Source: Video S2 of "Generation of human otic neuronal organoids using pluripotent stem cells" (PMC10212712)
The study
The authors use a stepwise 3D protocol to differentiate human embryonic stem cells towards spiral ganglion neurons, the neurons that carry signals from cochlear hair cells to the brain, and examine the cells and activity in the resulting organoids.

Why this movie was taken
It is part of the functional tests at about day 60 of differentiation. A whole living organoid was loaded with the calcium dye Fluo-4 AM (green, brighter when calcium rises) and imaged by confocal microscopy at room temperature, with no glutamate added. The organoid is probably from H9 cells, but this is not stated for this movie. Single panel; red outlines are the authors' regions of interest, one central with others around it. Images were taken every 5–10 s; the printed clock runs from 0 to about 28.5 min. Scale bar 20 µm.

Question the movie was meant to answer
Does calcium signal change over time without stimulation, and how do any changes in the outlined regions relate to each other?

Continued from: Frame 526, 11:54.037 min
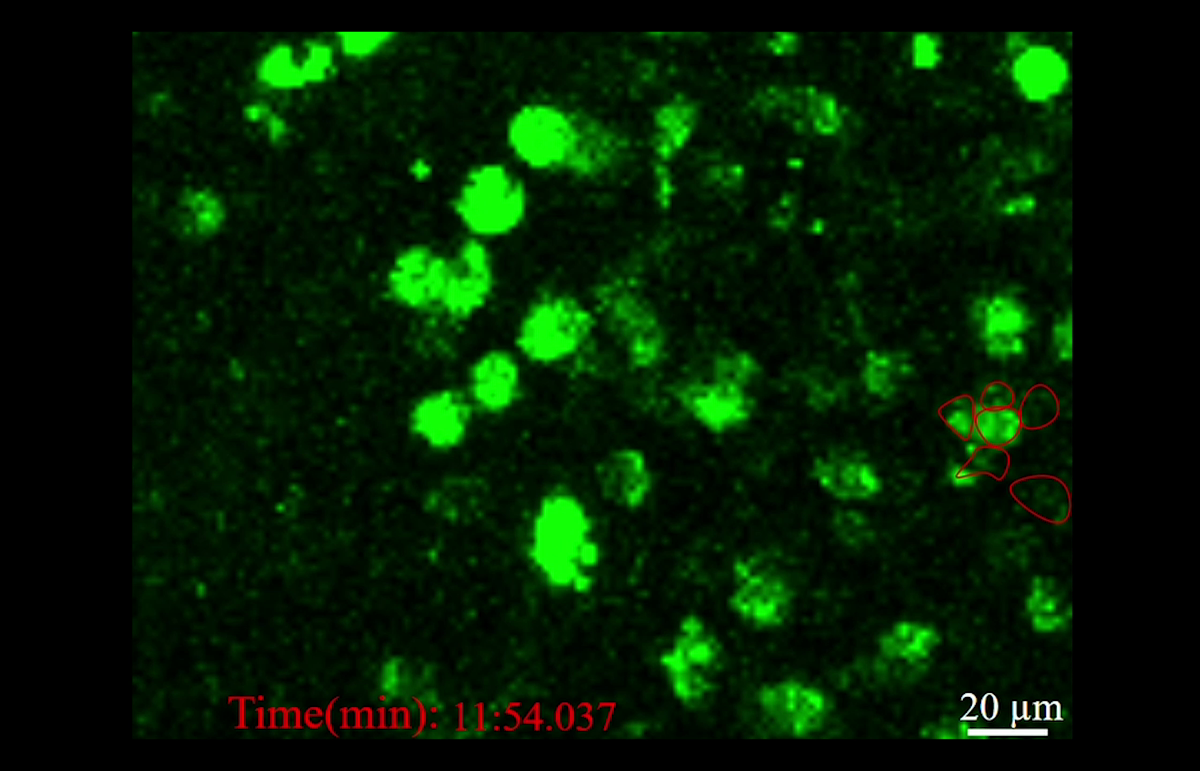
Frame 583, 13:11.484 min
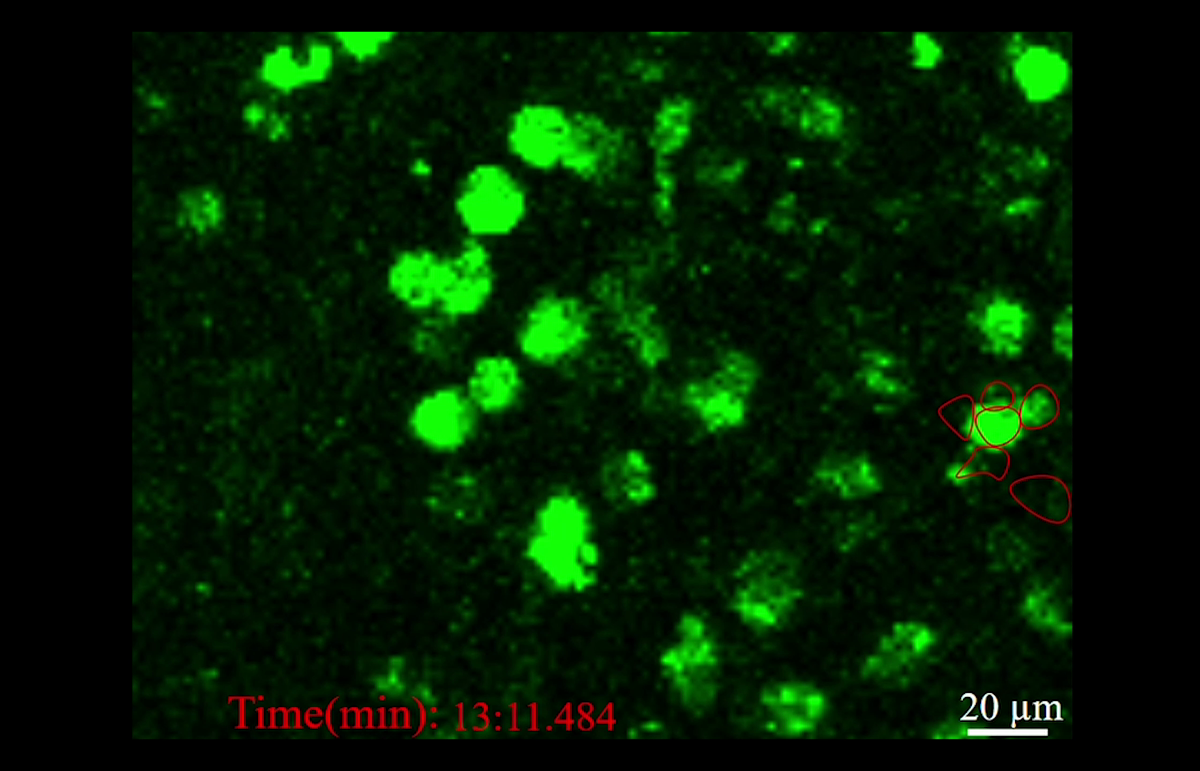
The central cell fires a fifth spontaneous calcium transient, and for the first time an outlined partner repeats: the neighbour on its upper right, which also joined the third event. The central cell is at its low, uneven level at 12:54, brightens sharply at 13:02 and is saturated by 13:11. The neighbour edges above background at about 12:54 and 13:02 and is moderately filled by 13:11. As in the third event, its first faint rise comes no later than the central cell's, and perhaps a sample before, but here the central cell overtakes it. Light spill may add to the edge facing the central cell, but the signal extends across the soma.

This repeat makes pure chance overlap less likely and fits a recurrent but unreliable link or shared input. The left cell, the most recent partner, flickers back up at 12:20, then finally clears by 12:54, completing a recovery of about two and a half minutes; it does not refill, perhaps because it is refractory. The lower and upper neighbours also stay dim.

The interval since the fourth rise is about 2.7 minutes, supporting a loose rhythm set perhaps by store refilling or recovering excitability. Cells beyond the group show no matching rise.

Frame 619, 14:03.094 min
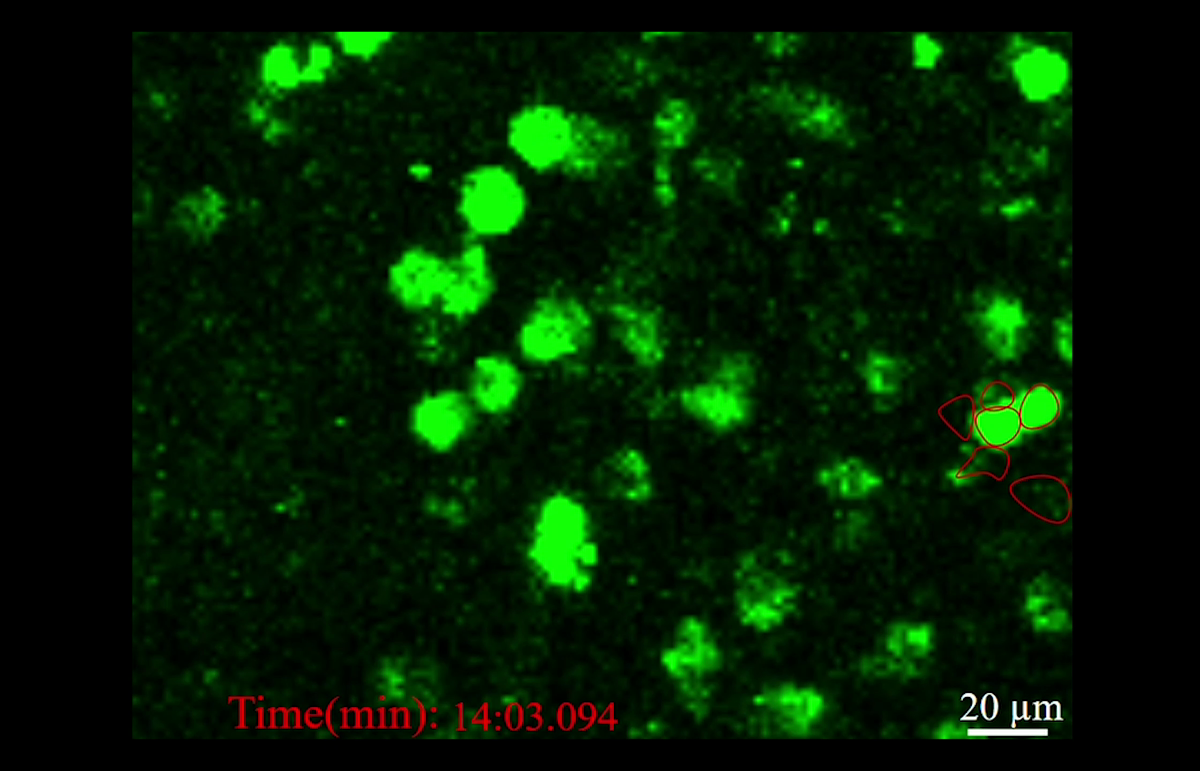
The upper-right neighbour keeps loading calcium until it joins the central cell in a sustained plateau. Its soma is partly filled at 13:11, mostly filled by 13:28 and saturated from about 13:37–13:46 through 14:03, while the central cell stays saturated throughout. The central cell thus reaches saturation roughly half a minute before its partner. The neighbour's spread across its whole soma rules out light spill as the main cause.

A climb this gradual suggests calcium accumulating over repeated firing, or slow store release through ATP or IP3 signalling, rather than one abrupt depolarization. The same neighbour rose less in the third event, so its response varies in strength and duration. In both cells, continued entry or release probably keeps pace with the pumps.

The upper neighbour also responds briefly: at 13:46 its far half brightens about 2.5-fold around a darker centre, fading over the next 20 s or so. Some spill is likely so close to two saturated cells, but they stay saturated while this signal falls, so a small transient of its own is plausible. The left and lower outlined cells stay dim and no distant cell follows, so even this stronger activity remains local.

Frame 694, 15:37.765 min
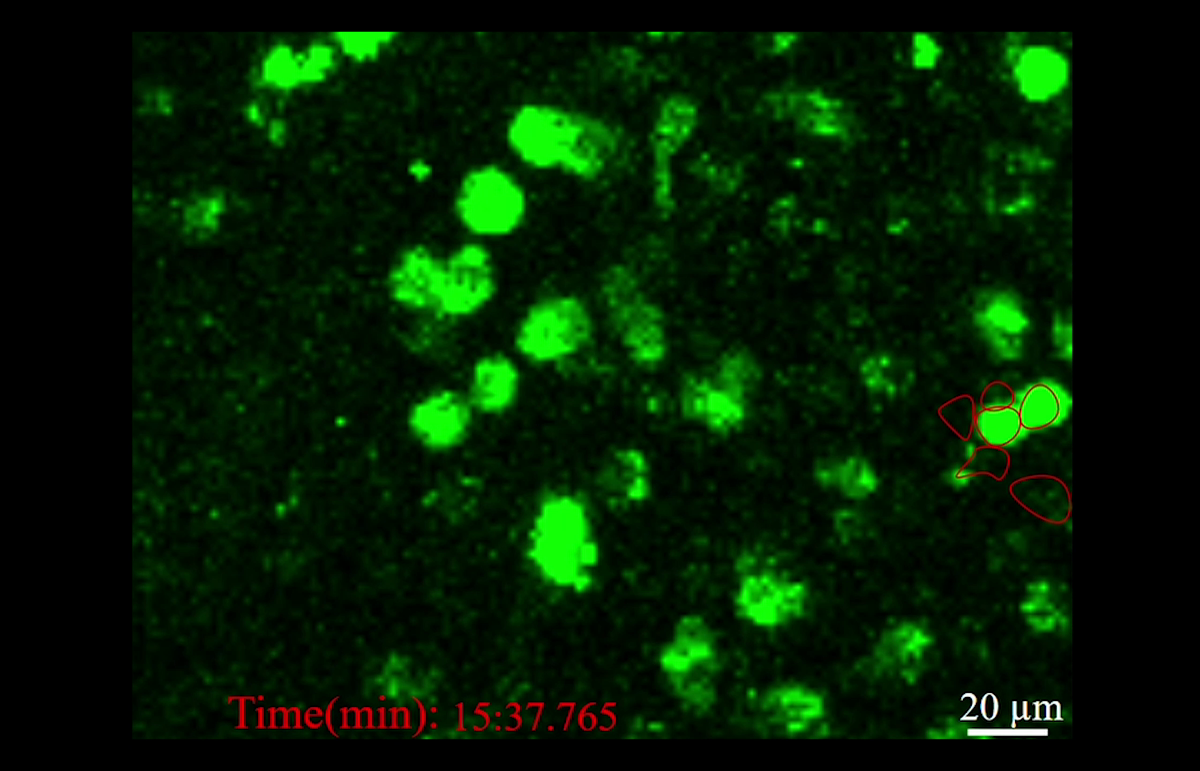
The central cell and its upper-right neighbour hold calcium high instead of recovering: both somata are saturated at every sampled moment from 14:03 to 15:37. The central cell has now stayed there for nearly two and a half minutes. Its earlier transients began to fall within about a minute and a half, and the other outlined cells cleared within about two and a half minutes, so continued entry or store release probably matches pump extrusion here. Prolonged depolarization with repeated firing, or store-operated entry, could do this, and weakened pumping is possible. Without a visible fall there is no separate sixth transient, so the loose rhythm is interrupted.

From about 14:20, the bright area of the upper-right cell spreads past its outline on the side away from the central cell, reaching some 4–5 µm by 15:37. The tissue shifts far less than this, so movement is a poor fit. Swelling from ionic load, an adjoining cell or process filling with calcium, or a dim rim crossing the saturation limit as calcium keeps climbing could explain it. The other outlined cells stay dim.

The lower-field soma fills again at 15:29–15:37, another of its own brief transients.

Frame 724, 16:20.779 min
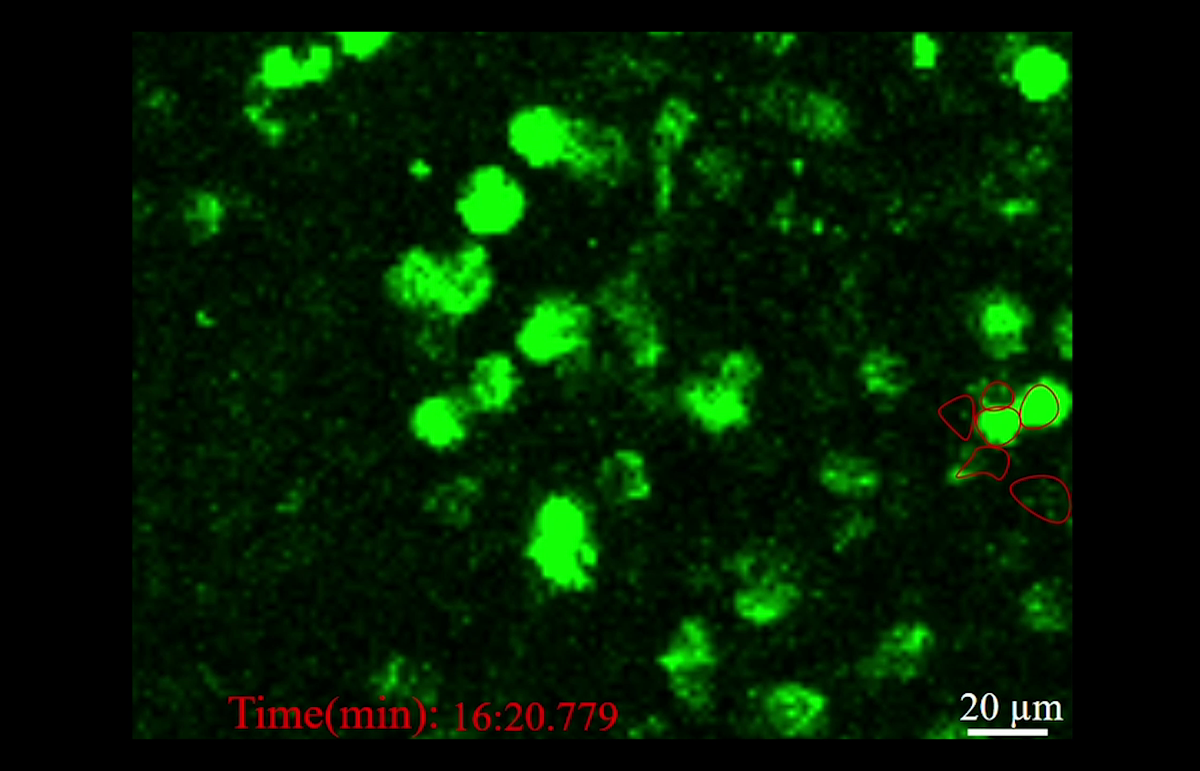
The central cell and its upper-right neighbour still hold calcium high, while a soma in the lower field clears its own load. That soma, about 70 µm from the pair, is bright at 15:37, loses most of its filling by about 15:54 and stays patchy to 16:20. This supports reading its fill as a brief, independent transient, since nearby cells largely hold their level. Its pumps and exchangers return calcium within tens of seconds.

The outlined pair has now been saturated for about three minutes or nearly so, which makes lasting entry or store release, or weakened extrusion, more likely than slow clearance of one load. Clipping could hide oscillations on top of the plateau. The bright area beyond the upper-right cell's outline persists without growing, which argues against progressive swelling but leaves an adjoining filled cell or process possible.

Faint patches in the upper neighbour at 16:20 are too close to noise and light spill to count as recruitment; the left and lower neighbours stay dim.

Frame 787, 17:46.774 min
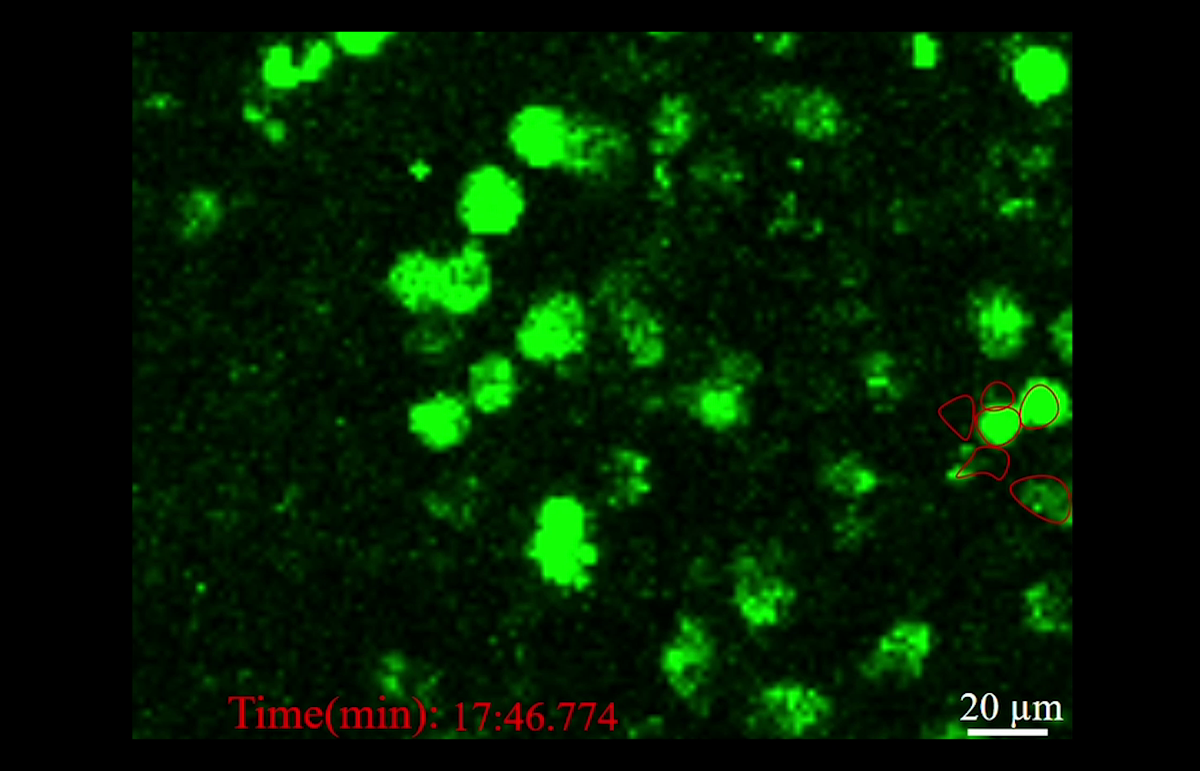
The lower-right outlined cell, silent until now, appears to begin its own calcium rise while the central cell and its upper-right neighbour still hold calcium high. It is near background through 17:29, then has patchy signal across much of its soma by 17:46. One sample cannot exclude movement into focus, but nearby cells do not brighten with it, and it lies about 20 µm from the saturated pair, too far for light spill to fill it readily.

The pair has been at or near saturation for over four minutes, so this cell was not recruited by the plateau's onset. Transmitter or ATP building up slowly could have brought it to threshold, though independent firing fits equally well.

The pair's long plateau still points to continued entry or store release, or weakened extrusion. The left, upper and lower outlined cells stay dim. A distant soma toward the middle of the field loses some signal gradually, probably clearing calcium, although slight focus drift could contribute.

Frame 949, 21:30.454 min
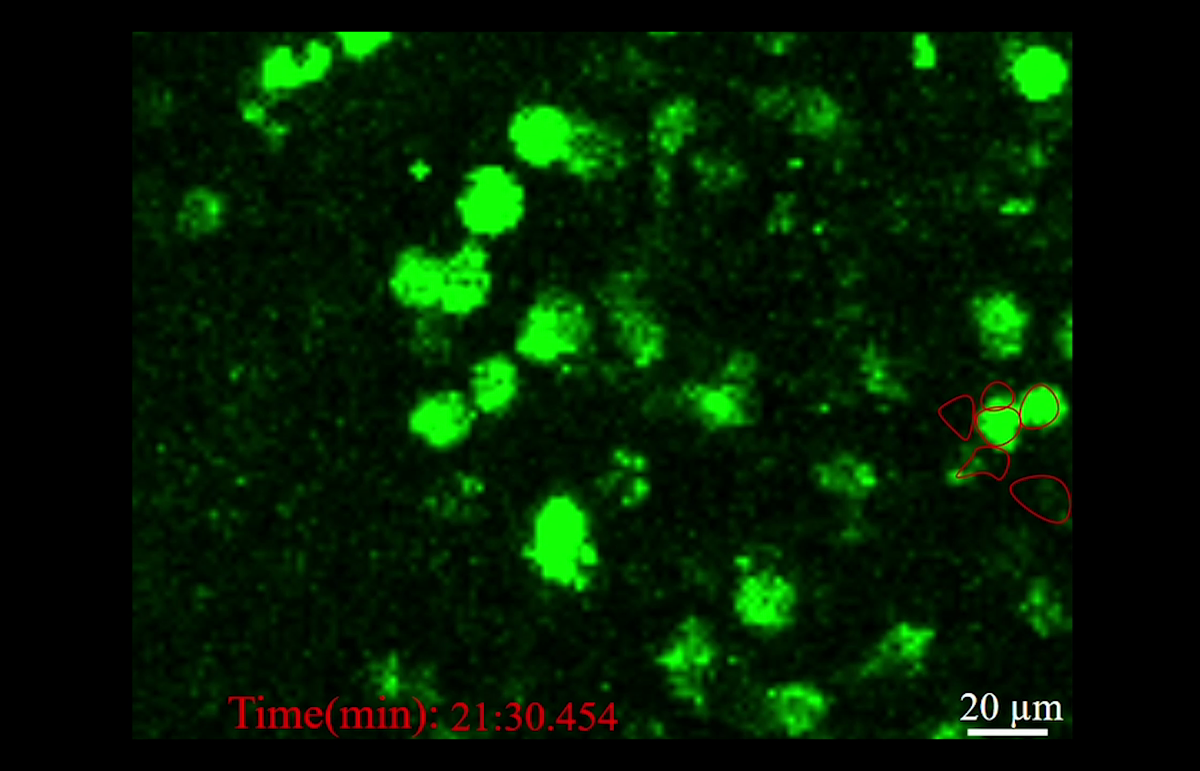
The lower-right outlined cell, quiet until 17:46, proves to be spontaneously active: it clears its first rise by about 18:12 and fires again at 19:56, filling its soma within one sample and fading over some 20 s. Two similar brief transients, about 2.2 minutes apart, make passage into focus a poor explanation. Neither coincides with a visible change in the saturated pair, so this cell seems to act independently of it.

The central cell and its upper-right neighbour still do not recover; both are saturated at each sampled moment to 21:30, making the central cell's plateau more than eight minutes long. Dips under the clipping could be missed. Sustained depolarization with continued entry remains possible, though so long a hold raises the likelihood of failing extrusion or calcium overload, perhaps worsened by imaging stress. The bright margin beyond the upper-right cell's outline has been retreating while its soma stays saturated, which argues against irreversible swelling and may mean that calcium is already falling beneath the saturation limit, or that an adjacent process is clearing. Signal next to the central cell's upper edge strengthens after about 21:00, still too ambiguous to call recruitment.

The lower-field soma fires at 18:30 and again at 21:30, once more about three minutes apart.

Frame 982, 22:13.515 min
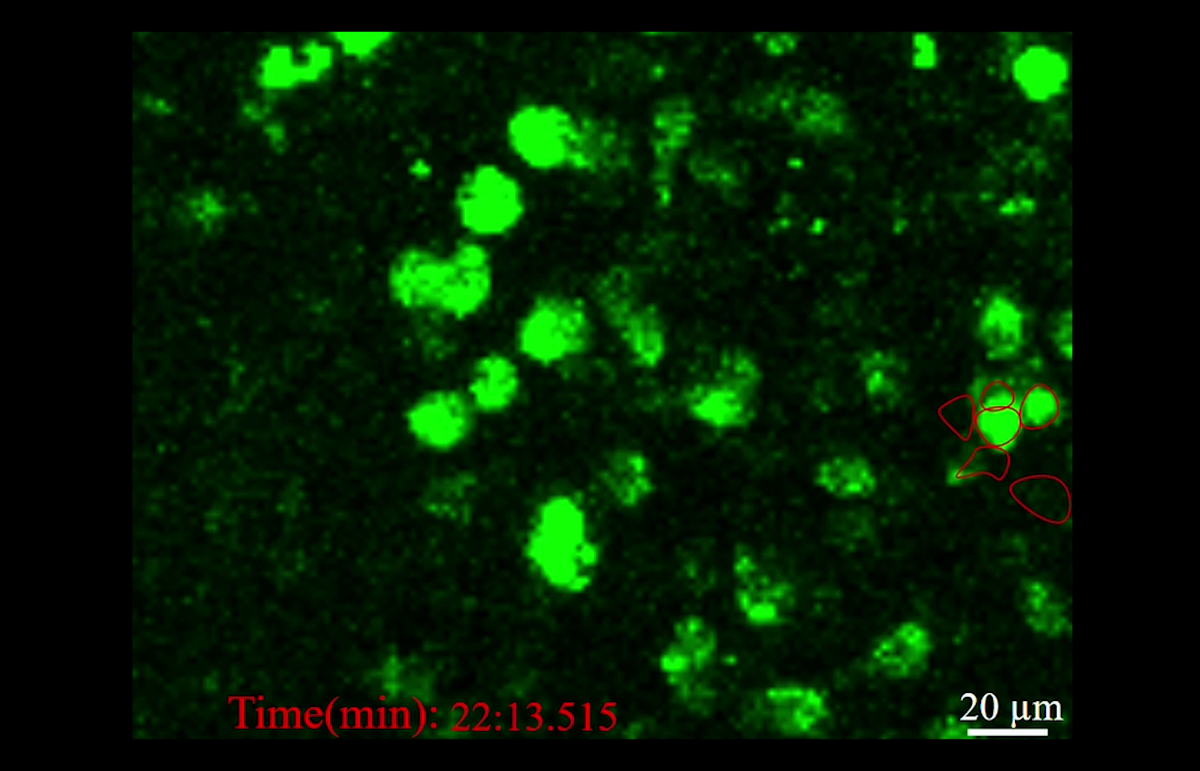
The upper-right outlined cell begins to release itself from its long calcium plateau while the central cell stays saturated. Its soma still fills the outline through about 21:56. By 22:05 to 22:13 the bright area has drawn in to the middle and the rim has dimmed, as expected when signal drops below clipping from the thinner edges first. Slight movement out of focus could contribute, but the central cell does not fade with it. If the fall is real, this cell's pumps still work, which argues against irreversible overload there. It also shows that the two plateaus can end separately, so each probably has its own sustaining entry or release.

As this cell weakens, the upper neighbour brightens, including its half away from the central cell, where signal roughly doubles by 22:05, with a faint haze just beyond it. The central cell's lower and outer flanks do not brighten at the same time, so simple light spill is a weaker explanation than a slow rise in the upper cell or in fine processes around it. The central cell's plateau now approaches nine minutes.

The lower-field soma clears most of its filling within about 20 s and becomes patchy, completing another brief, apparently independent transient.

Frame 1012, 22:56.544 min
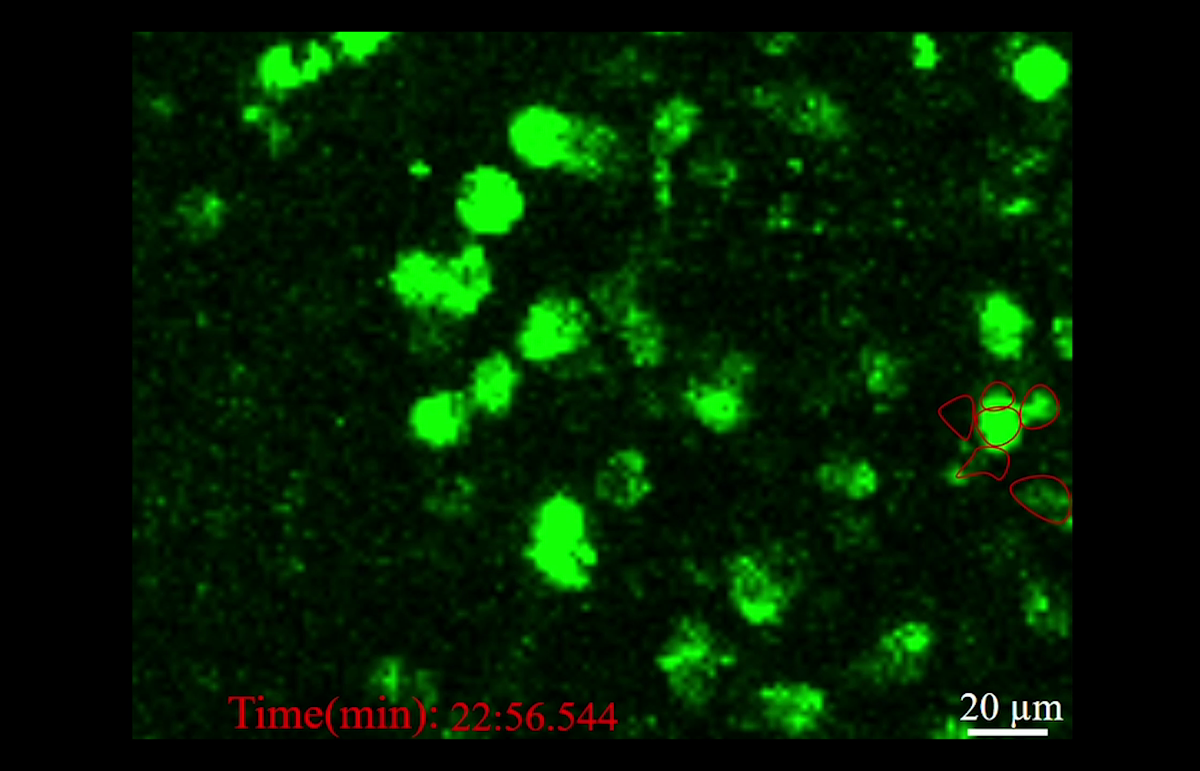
The upper-right outlined cell is now clearly recovering from its long plateau, so its pumps and exchangers outpace calcium entry once the sustaining drive weakens. Its signal stays strong to about 22:22, shrinks stepwise from 22:30, and by 22:56 is a partial, inner patch. This slow fall probably reflects a larger load, residual entry, or calcium returning from mitochondria. The central cell remains saturated, now for almost ten minutes, which supports separate control of the two plateaus and makes a shared focus shift unlikely.

The upper neighbour reaches its strongest signal at about 22:22, roughly three times its usual level in the half away from the central cell, then weakens unevenly. Because the central cell's own flanks elsewhere stay dark until later, a real though slow calcium rise in this neighbour is likely, with some spill added.

The lower-right outlined cell fires a third brief transient, rising at 22:30, peaking at 22:39 as strongly as its first, and partly cleared by 22:56. It comes about 2.7 minutes after its second, a spacing like that of the central cell's early rhythm. An unoutlined soma just above the group also fills by 22:56. These peaks come at different times, indicating staggered activity rather than one synchronized wave.

